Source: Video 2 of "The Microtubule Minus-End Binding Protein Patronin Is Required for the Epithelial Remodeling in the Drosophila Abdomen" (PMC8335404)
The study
The authors image living Drosophila pupae to ask how microtubules are organised in histoblasts, the epithelial cells that divide, migrate and replace larval cells to form the adult abdominal epidermis. They also test what the microtubule minus-end binding protein Patronin does there.

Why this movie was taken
It is the wild-type example of microtubule growth, at 25-26 h after puparium formation, when the histoblast sheet is migrating. EB1-GFP (shown in grey) binds the growing plus ends of microtubules, so each growing end appears as a short bright streak, called a comet. Such movies were taken on a spinning disk confocal with a 100x objective, in the apical plane. Single cells were cropped out of the sheet along their outline, so the area outside the cell is black. The methods say images were aligned along the dorsal axis, but which end is dorsal is not marked. One panel, 75 frames, 0.5 s apart; the printed clock runs from 0.0 to 37.0 s. Scale bar 5 µm.

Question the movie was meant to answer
Where in the cell do growing microtubule ends appear, in which directions do they travel, and how do they move?

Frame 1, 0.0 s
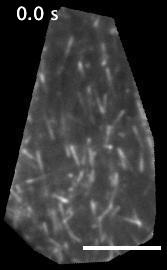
This histoblast is one cell of the epithelial sheet that migrates and replaces larval cells to build the adult abdominal epidermis. Its microtubules are polar tubulin polymers: plus ends switch between growth and shrinkage, while minus ends are usually more stable and often anchored or capped, for example by Patronin. EB1 recognises the GTP-tubulin-like lattice just behind a growing plus end and falls off as that lattice ages, so EB1-GFP marks only growing ends, leaving paused, shrinking and stable microtubules largely unseen. The experiment asks where growth appears under the apical surface and whether it favours one direction, as it might if minus ends were anchored at one site.

The cell is already growing many microtubules at once, with dozens of comets, mostly about 1-2 µm long, spread from its narrow end to its broad end and along its borders. Most lie near the cell's long axis, suggesting an aligned apical array; toward the broad end they are denser and more cross it obliquely. No single aster dominates, which fits dispersed, non-centrosomal minus ends but cannot prove them. Some comets have a bright head and fading tail, hinting at direction, but polarity and speed need motion. Round spots may be ends growing out of the plane.

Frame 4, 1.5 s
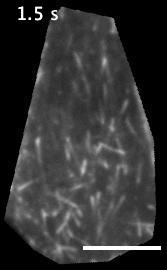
The histoblast is extending its apical microtubules in both directions along its long axis. Near one lateral border, a growing end moves toward the narrow end of the cell, carrying a bright EB1-GFP head with a fading tail. A second on the opposite side of the midline does the same, while other ends, one in the midline region and one along the far border, advance toward the broad end. Each of the first three gains about 0.7-0.8 µm in 1.5 s, roughly 0.5 µm/s. The head-and-tail shape fits EB1 binding fresh lattice and leaving as it ages, since nothing has to carry EB1 along.

This opposing growth argues against all minus ends being anchored at one pole; they are probably dispersed in an antiparallel array, though EB1 cannot show them. Toward the broad end, some microtubules grow across the axis, including one reaching the lateral border. A bent streak in the cell's middle could be one curved microtubule or two growing apart.

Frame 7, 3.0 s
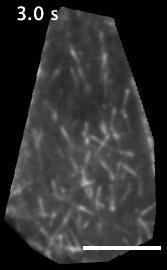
The histoblast keeps growing apical microtubules both ways along its long axis, even among close neighbours. Near the cell's middle, two EB1 comets that lay almost end to end separate, one gaining about 0.8 µm toward the narrow end and the other about 1 µm toward the broad end (roughly 0.5-0.7 µm/s). This extends the evidence for opposing polarities down to about a micrometre, although the minus ends remain unseen.

The bent streak resolves into several ends moving apart, so it was not one curved microtubule. Toward the broad end, an axial comet meets one growing across the cell, and a bright junction forms. Their approach along separate tracks suggests overlap rather than a new nucleation site; whether the microtubules touch is unclear.

Beside a lateral border, the comet tracked earlier dims and broadens after only a small advance. Its plus end probably slowed or stopped, losing its EB1-binding cap, or left the focal plane; EB1 alone cannot show whether it then shrank.

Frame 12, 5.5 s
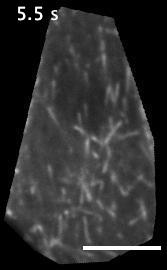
The histoblast keeps extending microtubules along both axial polarities, while others in the broad half grow across the cell. On one flank, a growing plus end advances about 1.5 µm obliquely toward the narrow end and nearby border in 2.5 s (about 0.6 µm/s). It keeps its heading, with a fading EB1 tail behind it, so it is probably polymerising steadily along a straight track. Near the middle, one end grows about 1 µm sideways toward the opposite border, while another curves toward the broad end at about 0.5 µm/s.

The bright junction peaks within about a second, then splits into diverging comets and fades. This favours microtubules briefly crossing over a lasting nucleation site, though short-lived branching cannot be excluded. A second, Y-shaped junction is now present in the middle; its arms also extend outward, so crossing and local nucleation remain hard to separate. Nearer the narrow end, a zigzag forms where a broad-end-directed comet passes between two going the other way, again suggesting closely packed antiparallel microtubules.

The middle of the narrow half is dimming faster than the rest of the cell, in its diffuse EB1 as well as its comets. That looks like a volume that excludes EB1 coming into the imaged plane, possibly the nucleus, rather than microtubules simply ceasing to grow there.

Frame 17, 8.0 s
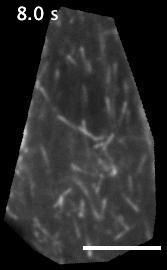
The histoblast's plus ends keep growing at about 0.5-0.7 µm/s, and some now reach the lateral cortex. The oblique comet on one flank covers another 1.5 µm or so and arrives at the border, while a second EB1 comet follows almost the same line behind it. The second microtubule may be growing along the first, as in a bundle, or both may follow a shared cortical path. On the opposite side, an end growing sideways meets the border by 6.0-6.5 s, then its EB1 signal fades within about 1.5 s. It probably stalled or began shrinking there, though it could have turned down the lateral membrane out of the apical plane.

Axial growth is lopsided in the narrow half: since the start, most ends that can be followed there run from mid-cell toward the narrow end, while the broad half sends similar numbers each way. Minus ends lying mostly around mid-cell would produce this, but they are not seen.

The Y-shaped junction lasts longer than the first one. One arm leaves toward the narrow end, and fresh short arms appear within about 0.3 µm of the same spot. That makes local nucleation or clustered minus ends more plausible here, although repeated crossings could look alike. In the former zigzag, two neighbours have moved toward the narrow end, supporting separate closely packed microtubules.

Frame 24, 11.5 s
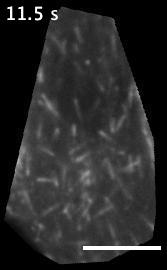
The histoblast renews its growth in the middle of its broad half, where comets had thinned slightly by 8 s and now return to about their starting density. From about 9 s, short EB1 comets crowd this region, including a brief comb of nearly parallel ends at 10-10.5 s. These may be newly nucleated or rescued microtubules with clustered minus ends, but ends growing up into the apical plane would look similar. Two growing ends leave this region in opposite sideways directions, each at roughly 0.5 µm/s, so growth here is not confined to the long axis.

On one flank, the second microtubule keeps following the earlier oblique track and covers about 1.7 µm toward the border, strengthening the case for a bundle or shared guide. Where the first arrived, EB1 signal persists and creeps along the border at only about 0.2 µm/s, perhaps a slowed, deflected end or successive arrivals.

The Y-shaped junction breaks up by about 10.5 s as its arms separate, weakening the case for a lasting nucleation site there.

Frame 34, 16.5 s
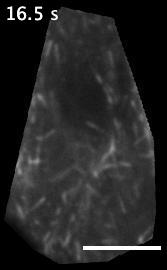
The histoblast's crowded growth site in the broad half opens into a fan of plus ends. Two neighbouring EB1 comets run side by side toward the broad end at about 0.45 µm/s, while a brighter one travels obliquely toward a lateral border at about 0.4 µm/s. A sideways-growing end reaches the area beside that border at about 13 s and merges into diffuse signal. This divergence strengthens the case for locally clustered minus ends, though microtubules rising into the apical plane from below could also spread this way.

From about 15 s, a bright EB1 focus holds still for at least 1.5 s on the other side of this region, with arms toward the opposite flank. One arm, about 2 µm long, becomes clear within a second, too fast for a single end growing from the focus. Overlapping comets or a microtubule entering focus are likelier than simple branching.

The dimming middle of the narrow half deepens into a nearly comet-free oval from about 15 s, while comets persist along its flanks. Its diffuse EB1 signal falls as well, so an organelle such as the nucleus probably fills this part of the plane, because it rose or because the focus moved deeper. By 16.5 s comets are thinning in the middle of the broad half too.

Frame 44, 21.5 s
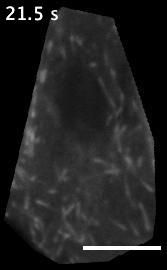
The histoblast loses most visible growth from the middle of its broad half while its flanks and borders keep theirs. Comets there drop to little more than half their density at 12-13 s, leaving a diffuse EB1 haze. Because the oval empties over the same seconds, a deeper focal plane or a bulging apical surface explains this better than microtubules ceasing to grow.

A junction is now made by two growing ends that meet. In the broad half, one EB1 comet leaves a lateral border and grows obliquely inward toward the narrow end, covering about 1.6 µm by 20.0 s (0.45 µm/s). A second approaches from the broad-end side, and the two merge into a bright spot that becomes a small, fading X by 21.5 s. Here crossing explains the junction better than nucleation. The earlier bright focus also loses its arms by about 19 s, so it was no lasting nucleation centre. Another microtubule near this crossing grows toward the lateral border at about 0.5 µm/s, keeping the directions mixed.

In the narrow half, the comet-poor oval persists, and EB1 streaks recur along one curved path at its edge, joining into a line roughly 3 µm long at 19 s. Several microtubules probably share a track or bundle around an excluding organelle, possibly the nucleus, though no nuclear marker confirms this.

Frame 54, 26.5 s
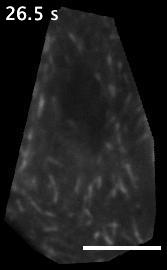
The histoblast keeps delivering plus ends to its lateral borders along nearly straight, oblique tracks, now on both flanks. In the broad half, one EB1 comet moves toward one border and the narrow end, covering about 1.8 µm between 22.5 and 26.5 s (0.45 µm/s). On the opposite flank, neighbouring comets run side by side to the other border at a similar speed. Another end travels toward the broad end at about 0.6 µm/s, with a second comet on nearly the same line behind it, which again suggests a bundle or shared guide.

Along one lateral border, diffuse EB1 signal sharpens into a line over 3 µm long by 25.0 s, then pulls apart. A bright comet leads away toward the narrow end while the other tip advances toward the broad end, each at about 0.3 µm/s, and a gap opens between them by 26.0 s. The line was therefore at least two plus ends growing in opposite directions along the cortex, not one long comet. They could come from neighbouring antiparallel microtubules or from minus ends clustered between them.

In the broad half, a short streak lengthens at both tips by about 0.4 µm in the last second. Two ends are probably growing apart, although a curved microtubule entering focus could look similar.

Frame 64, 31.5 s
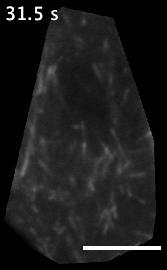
The histoblast runs opposite-polarity growth along a single lateral border. Beside the comet-poor oval, an EB1 comet travels about 2 µm toward the narrow end in 5 s (0.4 µm/s), and by 30.0-30.5 s it is one of several short parallel ends side by side, probably a bundle. Farther along that border, EB1 signal forms a line over 3 µm long again, but its broad-end tip barely advances after 30.0 s. That end has probably slowed, or several ends share a cortical track.

In the broad half, one plus end grows about 1.7 µm toward the broad end in 4 s and joins a branched cluster, which looks more like convergence than nucleation. Another crosses to the opposite border at roughly 0.5 µm/s and stops advancing there by about 30.5 s.

At the oval's broad-side edge, EB1 signal recurs near one spot from 27.5 s, and by 31.5 s a streak extends from it toward the broad end with a short side arm. This could be a site of clustered minus ends, though ends emerging around the excluding organelle would look the same.

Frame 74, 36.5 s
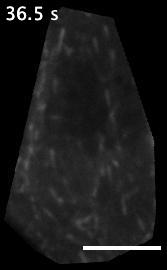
The histoblast ends the movie growing apical microtubules both ways along its long axis and obliquely to its borders. Beside the comet-poor oval, an end leaves the bundle and travels about 2.5 µm toward the narrow end in 5 s (nearly 0.5 µm/s), keeping a sharp EB1 comet. It continues the path of the comet that pulled away along this border from 24.5 s, making about 5 µm of growth in 12 s if it is the same end, although it passed through several parallel ends on the way. On the oval's opposite edge, another follows the same curved path as earlier ends, supporting a shared track.

In the broad half, one end grows about 2 µm toward the narrow end by 36.5 s, while two successive ends nearby advance toward the broad end along nearly one line. A further end grows obliquely to the lateral border and merges with the cortical EB1 line by 34.0 s. That line then breaks into short comets, some running toward each end of the cell, so the cortical array is antiparallel.

At the suspected site by the oval, the side arm moves off sideways at about 0.3 µm/s and the cluster disperses, weakening the case for lasting nucleation. These movements fit dispersed minus ends with mixed, mostly axial polarity, though EB1 leaves their anchors, including any Patronin, unseen.

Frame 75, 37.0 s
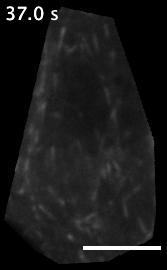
The histoblast keeps polymerising in mixed directions over this last half second, and neighbouring microtubules in the broad half again appear antiparallel. One EB1 comet extends about 0.3 µm obliquely toward a lateral border, its bright head leading a fading tail. Beside it, on a nearly parallel line, another shifts about 0.15 µm the opposite way, inward and toward the broad end. These steps are too short for reliable speeds, but the head-and-tail shapes support both directions.

Nearby, the triangular cluster opens. One arm moves obliquely toward the narrow end, leaving a gap between it and the vertex where they had seemed joined. That suggests separate ends briefly overlapping, although growth away from a shared origin would also leave a gap as EB1 dissociated behind the tip.

Across 37 s, growth recurs along the flanks, at the borders and throughout the broad half, without one persistent visible organising centre. Dispersed minus ends remain the likeliest explanation, but this wild-type movie alone cannot show whether Patronin holds them.

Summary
This histoblast maintains a dynamic apical microtubule array in which EB1 marks only the plus ends that are growing. At 0.0 s dozens of comets lie mostly near the cell's long axis, with more oblique growth in the broad half. By 3.0 s neighbouring ends are growing in opposite directions, typically at 0.3-0.5 µm/s, with some reaching 0.6-0.7. Between 5.5 and 8.0 s some reach the lateral borders, where their EB1 fades or creeps slowly, probably because growth stalls or turns out of the plane. From 9 s short comets again crowd the middle of the broad half, then fan out. Junctions form and break up within seconds, and at 20.0-21.5 s two approaching ends make one by crossing. The middle of the narrow half dims from the start and is a nearly comet-free oval from about 15 s. Between about 15 and 19 s the middle of the broad half also loses comets, recovering only partly, while flanks and borders keep theirs. Along one border, opposing ends then grow past or away from each other until the end. Overall EB1 signal halves, probably largely through bleaching, so late comet counts do not show reduced growth. Dispersed minus ends probably support this array, but neither they nor Patronin are visible.

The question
The movie answers this partly. Growing ends appear throughout the apical plane at first (0.0 s), then mainly in the broad half, along the flanks and at the borders (16.5-37.0 s). Of about 300 paths followed for at least 1 s away from the borders, roughly 115 run within 30° of the axis toward the narrow end, 75 toward the broad end, and the rest obliquely or sideways. The excess comes from the narrow half (65 against 18, clearest before 12 s); the broad half is balanced (50 against 57). Most ends move steadily along straight or gently curved paths at 0.25-0.5 µm/s (median about 0.37); some slow or vanish at borders (8.0, 31.5 s). This is one cell, comets right at the borders are not counted, and the dorsal end is unmarked, so the bias cannot be tied to the migration axis. Birth sites are also uncertain, since ends entering the plane resemble new growth.

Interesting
First, successive plus ends reuse nearly the same line (8.0-11.5, 26.5, 36.5 s), including a curved path beside the oval. Microtubules may grow along bundles or shared guides; I am moderately confident. Imaging EB1 with labelled tubulin, then cutting the older microtubule by laser, would test this.

Second, the oval loses diffuse EB1 as well as comets, quickly over 0-6 s and again by 18 s, the second time together with comets in the middle of the broad half. An organelle, probably the nucleus, seems to fill that part of the plane, and a deeper focus or a bulging surface would explain the joint loss. I am moderately confident that it is not a real halt in growth. A nuclear marker with fast z-stacks would settle it.

Third, the cortical EB1 lines along one lateral border (25.0, 31.5, 34.0 s) contain ends growing in opposite directions. One comet leaves such a line toward the narrow end and can be followed for about 5 µm from 24.5 to 36.5 s (0.4 µm/s), perhaps as a single long-lived end. I am confident that the border array is antiparallel, but not about what holds it there. Imaging EB1 with a junction marker in three dimensions, then depleting candidate cortical linkers and measuring how long ends keep growing, would test it.

